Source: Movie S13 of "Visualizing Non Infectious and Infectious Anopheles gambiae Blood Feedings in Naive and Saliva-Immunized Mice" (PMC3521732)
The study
The authors film Anopheles gambiae mosquitoes, uninfected or infected with the rodent malaria parasite Plasmodium berghei, biting the skin of anaesthetised mice. They also follow what happens in the skin after the bite, including the fate of the saliva and of the parasites.

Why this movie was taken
It looks at parasites that a mosquito bite has left in the skin. The mosquitoes carried P. berghei strain NK65, which makes GFP at the oocyst and sporozoite stages, so the bright objects are sporozoites. The skin is the shaved back of a living, anaesthetised mouse, imaged by fluorescence (the paper mentions a stereoscopic fluorescence microscope). One cluster of sporozoites was chosen, in the lower dermis very close to fat cells. Single greyscale panel, 256 by 256 pixels. The recording covers 15 min in 301 frames, so about 3 s per frame if evenly spaced (our calculation). No clock or scale bar is visible in the frames seen, and no scale is stated.

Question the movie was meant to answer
What do individual sporozoites do in the skin over this period, and do they all behave alike?

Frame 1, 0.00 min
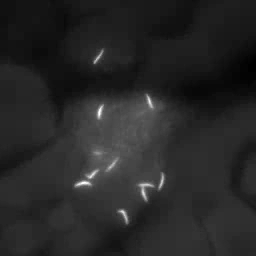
A mosquito has left a small cluster of *P. berghei* sporozoites in the lower dermis, each a single slender cell filled with GFP. The large, dim, rounded bodies around them are probably fat cells, and the hazier patch holding most of the parasites is probably connective tissue, perhaps with out-of-focus GFP.

Sporozoites have no flagella and do not crawl like amoebae. From other work, they glide: a myosin motor beneath the plasma membrane pulls on short actin filaments coupled to surface adhesins such as TRAP, driving the cell forward at about 1–2 µm per second. Gliding lets some reach a blood vessel and then the liver, while others enter lymphatics or stay in the skin. The recording asks whether neighbours deposited together share one behaviour.

About ten or eleven parasites are visible, mostly intact and well separated. Several are crescents, the curvature typical of the sporozoite's microtubule-supported body; others look straight, perhaps because they are seen edge-on. One is sharply kinked, either bending or overlapping another, two meet in a T, and a faint one probably lies deeper. They point in many directions, so no common heading is evident. A single frame cannot tell gliding cells from resting ones.

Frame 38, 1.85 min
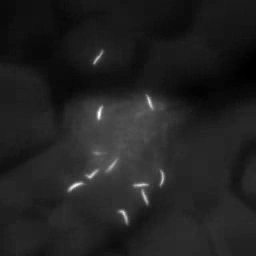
Several sporozoites are motile but getting nowhere: they shuttle along their own long axes, while neighbours a body length or two away barely move. The bright crescent at the edge of the cluster slides out along its curve by about 40% of its body, returns to its starting place, then slides out again. The isolated parasite beyond the main group slides a similar distance away from the cluster and comes back. The T's crossbar cell makes smaller strokes, about a quarter of its body, and its partner draws away from it, showing they are separate cells. The crescent beside the T creeps lengthwise. The kinked and hooked sporozoites keep their place and shape, so those bends look persistent rather than part of a stroke.

Tissue motion would carry all the parasites together, so these shifts are probably motor-driven. In vitro, sporozoites can rock to and fro over a single adhesion site ("patch gliding"), but at peak speeds above those of normal gliding (PMC8557484). Even the edge crescent's quickest slide is only about 0.4 µm per second, taking its body as 10 µm, so this is a slower shuttling. Poor adhesion turnover, or confinement by the matrix beside the fat cells, could explain the reversals. None has left the cluster.

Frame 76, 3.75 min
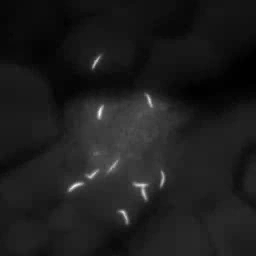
The motile sporozoites are still shuttling rather than travelling, and neighbouring cells do so independently. In the T pair, the crossbar cell creeps, pauses, then slides toward the neighbouring crescent, about a quarter of its body in all by 3.0 min, bowing slightly; it then returns to just past its start in about 30 s. Its partner first backs off a little, then moves up its own axis by about a third of its body until the two overlap again, though they may lie at different depths. The bright edge crescent slides slightly farther out, slips partly back and then rests for the last minute. The isolated parasite rocks and ends about a quarter of a body length nearer the cluster, and the crescent nearest the T slips a short way along its curve and returns. The kinked and hooked cells stay put.

Motion along different axes at different times argues against breathing or pulse as the cause. If these cells are about 10 µm long, as known from other work, the crossbar's return averages only a little over 0.1 µm per second, well below the roughly 1.4 µm per second of gliding in mouse skin (PMC4594146). Probably the motor works but adhesions fail to release, or the matrix holds the cells.

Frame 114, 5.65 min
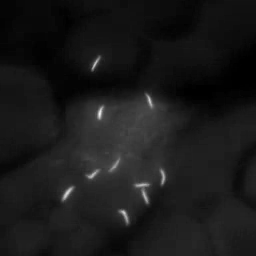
The sporozoites are still tethered to short tracks, and one cell repeats its stroke with pauses built in. The T's crossbar cell slides about 40% of its body toward the neighbouring crescent over about 50 s, but in two quick steps separated by a pause and a small slip back; it then returns most of the way in about 20 s. Its moving phases are similarly quick in both directions, so the slow advance reflects the pause. A motor straining against an elastic hold and then recoiling could give such a cycle, and so could active reversal. Its partner slips back along its own axis late in the interval, reopening the gap between them.

The crescent at the cluster's edge holds still at first, then slides outward by a little over 60% of a body length in about 70 s. Its body turns steeper as it goes, as expected for a curved cell following its own arc. Unlike its earlier strokes, this one has not yet reversed. The isolated parasite backs off briefly, then slides about a third of its body toward the cluster over a minute and stays near there. The faint, probably deeper body above the kinked cell drops out of view within seconds at about 4 min while its neighbours stay sharp; it may have moved or tilted out of focus. The kinked and hooked cells remain in place.

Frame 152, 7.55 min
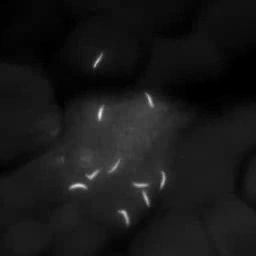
The crescent at the cluster's edge completes its cycle, so the long outward stroke left open in the last note was also a tethered one. It starts back slowly, covers half a body length in under 30 s, overshoots a little and settles by about 7.1 min, some three-quarters of a body length from its farthest point. It then stays almost still. It stops close to its earlier resting place, though lying flatter, so one site or a pocket in the matrix may hold it.

The T's crossbar cell finishes a quick slide toward the neighbouring crescent, slips back slightly and advances again, then returns by over 40% of its body, most of it in about 25 s. Advance and return can thus be equally quick, which leaves active reversal as likely as elastic recoil. Its curve changes with its place: it arches away from its partner near the crescent and bows toward it at the other end. Its partner completes a retreat of about a quarter of its body and then stays, so the gap remains open.

The isolated parasite slides back from the cluster by about a third of its body in half a minute, then creeps partway in again. The crescent beside the T slips along its curve and back, and a thin cell at the top of the patch makes a small excursion and returns. The kinked and hooked cells remain anchored, so individual differences persist at halfway.

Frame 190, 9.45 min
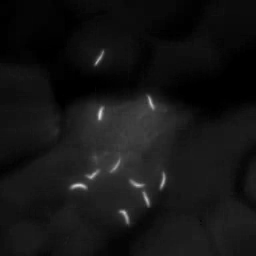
The sporozoites remain tethered, and the T's crossbar cell keeps cycling almost without rest. It slides about 20% of its body toward the neighbouring crescent, pausing on the way, and returns by about a third in 20 s. It advances again by about a quarter over some 35 s, then slides away by about a third in under 30 s, ending tilted and more strongly bowed, with that last stroke not yet reversed. Returns are quicker than advances here, so recoil from an elastic hold stays possible beside active reversal. The bow suggests that part of the cell is held while the motor pushes the rest, or that it is following a curved path.

The crescent beside the T slips about a third of a body length along its arc and mostly returns, while the crossbar's partner scarcely moves, so their strokes are not coupled. The isolated parasite backs away from the cluster slightly, then largely rests. The bright edge crescent only rocks, and the kinked and hooked cells hold their places. Faint haze near the kinked cell and a faint spot toward the neighbouring fat cell vanish together within about 10 s near 7.9 min, as a compact faint spot appears above the kinked cell. A deeper parasite may have moved, but a single one would not easily account for both losses, and the signal is too blurred to follow.

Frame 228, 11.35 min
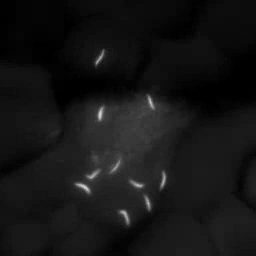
The bright crescent at the cluster's edge shows that a resting sporozoite still has a working motor. After holding its place for most of a minute, it slides along its arc by about 40% of its body in under 20 s, turning steeper as it goes, then only rocks slightly about its new position. Its earlier outward stroke took about a minute, so speed varies within one cell, probably as adhesions engage and release unevenly.

The T's crossbar cell does not at first reverse the stroke left open last time. It pushes on away from the neighbouring crescent by another quarter of its body and tilts further, then slips back part of the way in about 10 s, creeps a little and rests. It now lies beyond the track it had been retracing, still bowed toward its partner, so a tether or pocket can give way or be left for a new one. Its partner retreats about a quarter of its length in steps over the same minute and stays there, widening the gap between them.

A thin cell at the top of the patch slides about a third of its body toward the dark gap over most of a minute, curving slightly, and returns in about 30 s. The isolated, kinked and hooked cells and the crescent beside the T barely move. Activity thus shifts between cells, while none leaves the cluster.

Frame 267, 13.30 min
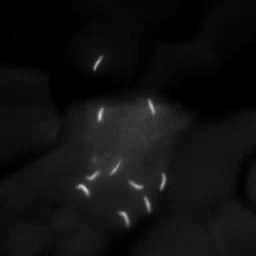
The bright crescent at the cluster's edge is the most active sporozoite now, and it retraces its curved track in both directions. After a short rest it slides back by about 40% of its body in roughly 40 s, reaching about where it lay before its last stroke and flattening until almost straight. It then reverses over about a minute, slightly overshooting its start, and ends steeper, shorter-looking and hooked at one end. The hook may be real bending against the matrix, or a change of tilt in a curved cell. Such a shape can therefore come and go, so the fixed hooks of its neighbours may reflect held postures rather than damage.

The isolated parasite slides lengthwise toward the cluster by about a quarter to a third of its body within 20 s, then largely rests. The T's crossbar cell creeps away from the neighbouring crescent by about a quarter of its body over more than a minute, halting on the way, then slips most of the way back in about 15 s; slow loading and quick recoil would fit this stroke. Its partner makes one small advance and return. The thin cell at the patch's top slips a little toward the dark gap and comes back, then moves away from the gap by the end. The kinked and hooked cells shift only slightly, as tissue drift would produce. No parasite has left the cluster.

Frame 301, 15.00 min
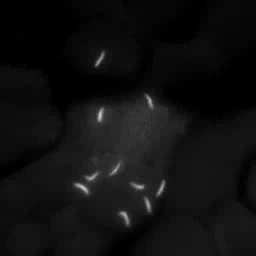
The sporozoites end the recording as motile but captive cells, and the bright crescent at the cluster's edge now cycles faster. Its hook opens as it slides about a quarter of its body in about 10 s. The cell soon returns to its steep, bent posture, then slides a little over half a body length in roughly 30 s and comes partly back. Because the bend recurs at one end of the track, it probably marks a tight spot or a change of tilt there, not damage.

Other cells wake in turn. The thin cell at the patch's top slides about 40% of its body toward the dark gap, then pauses. The crescent beside the T, at rest for several minutes apart from small slips, slides about half its body along its arc, looking straighter, and has started back by the end. The isolated parasite backs away from the cluster by about a quarter. The crossbar creeps a short way toward the neighbouring crescent but does not regain its old track. The kinked and hooked cells hardly move.

All ten clear parasites remain. Over 15 min they differ in activity, but none shows sustained gliding or leaves. Whether the matrix or poor adhesion release holds them remains unresolved.

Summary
*P. berghei* sporozoites glide with an actin–myosin motor coupled to surface adhesins, as known from other work. Here ten clear, GFP-filled parasites lie beside probable fat cells in the lower dermis, and all ten are still there at 15 min. By 1.85 min several shuttle along their own axes while neighbours stay put. The bright edge crescent slides farthest out along its arc at about 5.5 min, is back near an earlier stop by 7.55 min, and swings to the opposite slope (11.35 and 15.00 min). It covers about six body lengths in all but never spans much more than one. The T's crossbar cell strokes to and fro about once every minute or so until about 9 min, then pushes beyond that track, tilts and does not regain it, ending about 40% of a body length from its start. Its partner backs away in steps, opening the T for good by about 5.8 min. The crescent beside the T makes its largest move only near the end. Because cells move at different times along different axes, tissue motion cannot explain the strokes. Even the quickest slides reach only about 0.4 µm per second, taking a body as 10 µm, against about 1.4 µm per second for gliding in mouse skin (PMC4594146). The motors probably work, but stalled adhesion turnover or the surrounding matrix seems to hold the cells. Mutants that cannot shed TRAP also move slowly with pendulum-like strokes (PMC3406075), which makes poor adhesion release plausible but does not show it here.

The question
Individual sporozoites do not all behave alike, although none of the ten clear cells travels far. The edge crescent and crossbar are the most active (compare 0.00, 3.75, 5.65, 7.55 and 11.35 min). The isolated parasite, the thin cell at the patch's top and the crescent beside the T move now and then (the last at 15.00 min). The crossbar's partner mostly retreats. The short bright cell rocks slightly, the straight cell beside the kinked one shifts slowly by a fifth of its body or less, and the kinked and hooked cells show no motion beyond tissue drift. The movie answers clearly for this cluster and period, but only partly for skin sporozoites generally: it follows one chosen cluster, in one plane, at an unstated time after the bite. It cannot show why cells are held, whether resting ones are alive, or whether any leave later. In other work about half of the sporozoites in mouse ears never left the skin (PMC2667259).

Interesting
1. The crossbar cell's apparent curvature reverses with its place on the track: it arches away from its partner near the neighbouring crescent (3.00 and 6.85 min) and bows toward it at the other end (7.50 min), switching within single strokes. After about 9.4 min it stays bowed toward its partner. The edge crescent keeps its convex side on the same side. The crossbar may follow a winding gap in the matrix, roll about its long axis as it slides, or bend. The change is clear; the cause is uncertain. Fast three-dimensional imaging would distinguish these.

2. The crossbar's partner gains about half a body length after allowing for tissue drift. An early retreat is undone by 3.4 min, but those at about 5.5–6.0 and 9.5–10.5 min are kept, so intermittent motion may ratchet into slow displacement. I am moderately sure. Longer tracking, with collagen imaged to correct for drift, would test it, as would comparing sporozoites with altered TRAP.

3. The faint body above the kinked cell vanishes within seconds at about 4 min, haze lies about half a body length away until about 7.9 min, and then a compact faint spot appears near the first place. Resting neighbours stay equally sharp, so a general focus change is unlikely. A deeper sporozoite may move in brief, quick bursts, but a second faint spot nearby vanishes at the same moment, so image coding or a deeper tissue shift could explain it. I have low confidence. Two-photon stacks with labelled collagen and fat would help.

